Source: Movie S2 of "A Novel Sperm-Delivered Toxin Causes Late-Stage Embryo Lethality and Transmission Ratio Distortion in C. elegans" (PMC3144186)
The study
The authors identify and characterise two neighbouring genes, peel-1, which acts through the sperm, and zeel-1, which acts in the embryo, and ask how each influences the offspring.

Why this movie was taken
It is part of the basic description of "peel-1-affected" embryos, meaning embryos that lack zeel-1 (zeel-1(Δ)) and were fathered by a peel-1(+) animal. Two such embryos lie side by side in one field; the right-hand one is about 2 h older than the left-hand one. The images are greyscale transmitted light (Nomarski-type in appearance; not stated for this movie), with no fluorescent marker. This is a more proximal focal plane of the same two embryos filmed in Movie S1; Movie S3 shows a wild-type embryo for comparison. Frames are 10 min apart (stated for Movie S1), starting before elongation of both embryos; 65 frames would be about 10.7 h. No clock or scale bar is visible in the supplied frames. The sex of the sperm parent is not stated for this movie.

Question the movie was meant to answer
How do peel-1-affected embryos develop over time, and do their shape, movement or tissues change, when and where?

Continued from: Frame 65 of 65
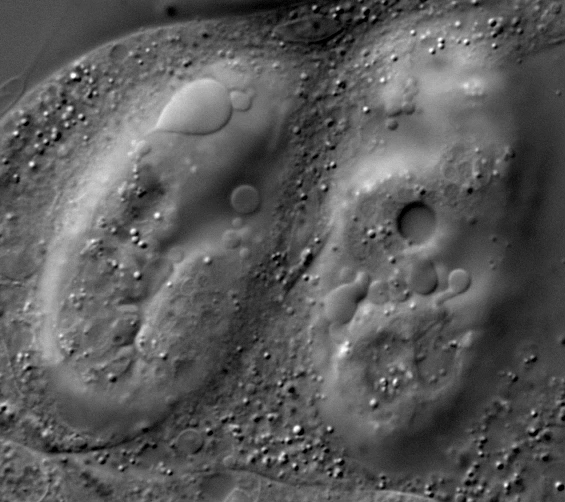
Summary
*C. elegans* embryos build tissues by fixed-lineage divisions. Their epidermis then squeezes the body into a worm, and muscle contraction is normally needed beyond about twofold. Both embryos, exposed to paternal peel-1 without zeel-1, began this programme with no clear defect. The younger kept cleaving for about 3.5 h, its surface cells rounding and flattening again much as in the wild-type control. The older formed a ventral bend by 50 min and was elongating by 1.8 h, but its tail stalled from about 2.3 to 2.5 h, at 1.5- to 1.7-fold, and slipped back. Its trunk buckled, its posture froze and a presumed vacuole appeared at 4.8 h; head blebs followed by 5.7 h. The younger reached comma stage around 4.3 h and approached twofold at about 6 h, taking over an hour from 1.5-fold against about 20 min in wild type. Its tail lobe had drawn back by 7 h, vacuoles appeared at about 7.2 h, and its head surface broke at 7.5 to 8 h. Neither recovered by 10.7 h. The sequence suggests tissues that could start elongation but could not sustain its mechanical load, then ruptured.

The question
The movie largely answers this for shape. Early development looks broadly intact (frames 1 to 9), elongation starts (12 to 15 in the older embryo, 27 to 30 in the younger), then stalls (16 to 27 and by 43). Degeneration follows at the head, ventral trunk and cleft (30 to 36, 43 to 65). Wild type shares the early bulging and the two-lobed waist, but then reaches twofold quickly and hatches. Movement is partly answered: the wild-type embryo past twofold changes posture in every interval, while the older affected embryo holds one posture from frame 30 and the younger nearly does from about 45. That suggests paralysis, though twitches cannot be resolved at 10-minute intervals. Tissue identity is not answered: epidermis, muscle and their attachment remain candidates. Other work reports muscle and epidermis as particularly affected (PMC3144190).

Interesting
First, vacuoles arose in the ventral trunk of both embryos about 2 h 20 min apart, slightly less than the 2 h 40 min between their body bends. PEEL-1 helps form a cation channel that swells cells (PMC12136403), which would explain necrotic vacuoles at a set stage. Timing is fairly secure within two embryos; which cells swell is not. Cell-type reporters with a death marker would test it.

Second, stalked or teardrop-shaped bodies emerged repeatedly near the same dorsal head region in the younger embryo, and the older also blebbed there, while granule-laden cells bulged from the ventral head of both. These could mark weak epidermal sites under internal pressure. I am moderately sure; imaging epidermal junctions and membranes in three dimensions would show whether gaps come first.

Third, both tails pulled back after stalling, and the older stalled before the usual muscle-dependent step. Stopping near twofold does not identify the tissue: muscle mutants do so (PMC3419604), but so do embryos with weakened epidermal actomyosin (PMC6514414). An early epidermal failure alongside paralysed muscle is my guess. Tracking epidermal length alongside fast twitch imaging, and restoring zeel-1 in epidermis or muscle alone, would separate these.

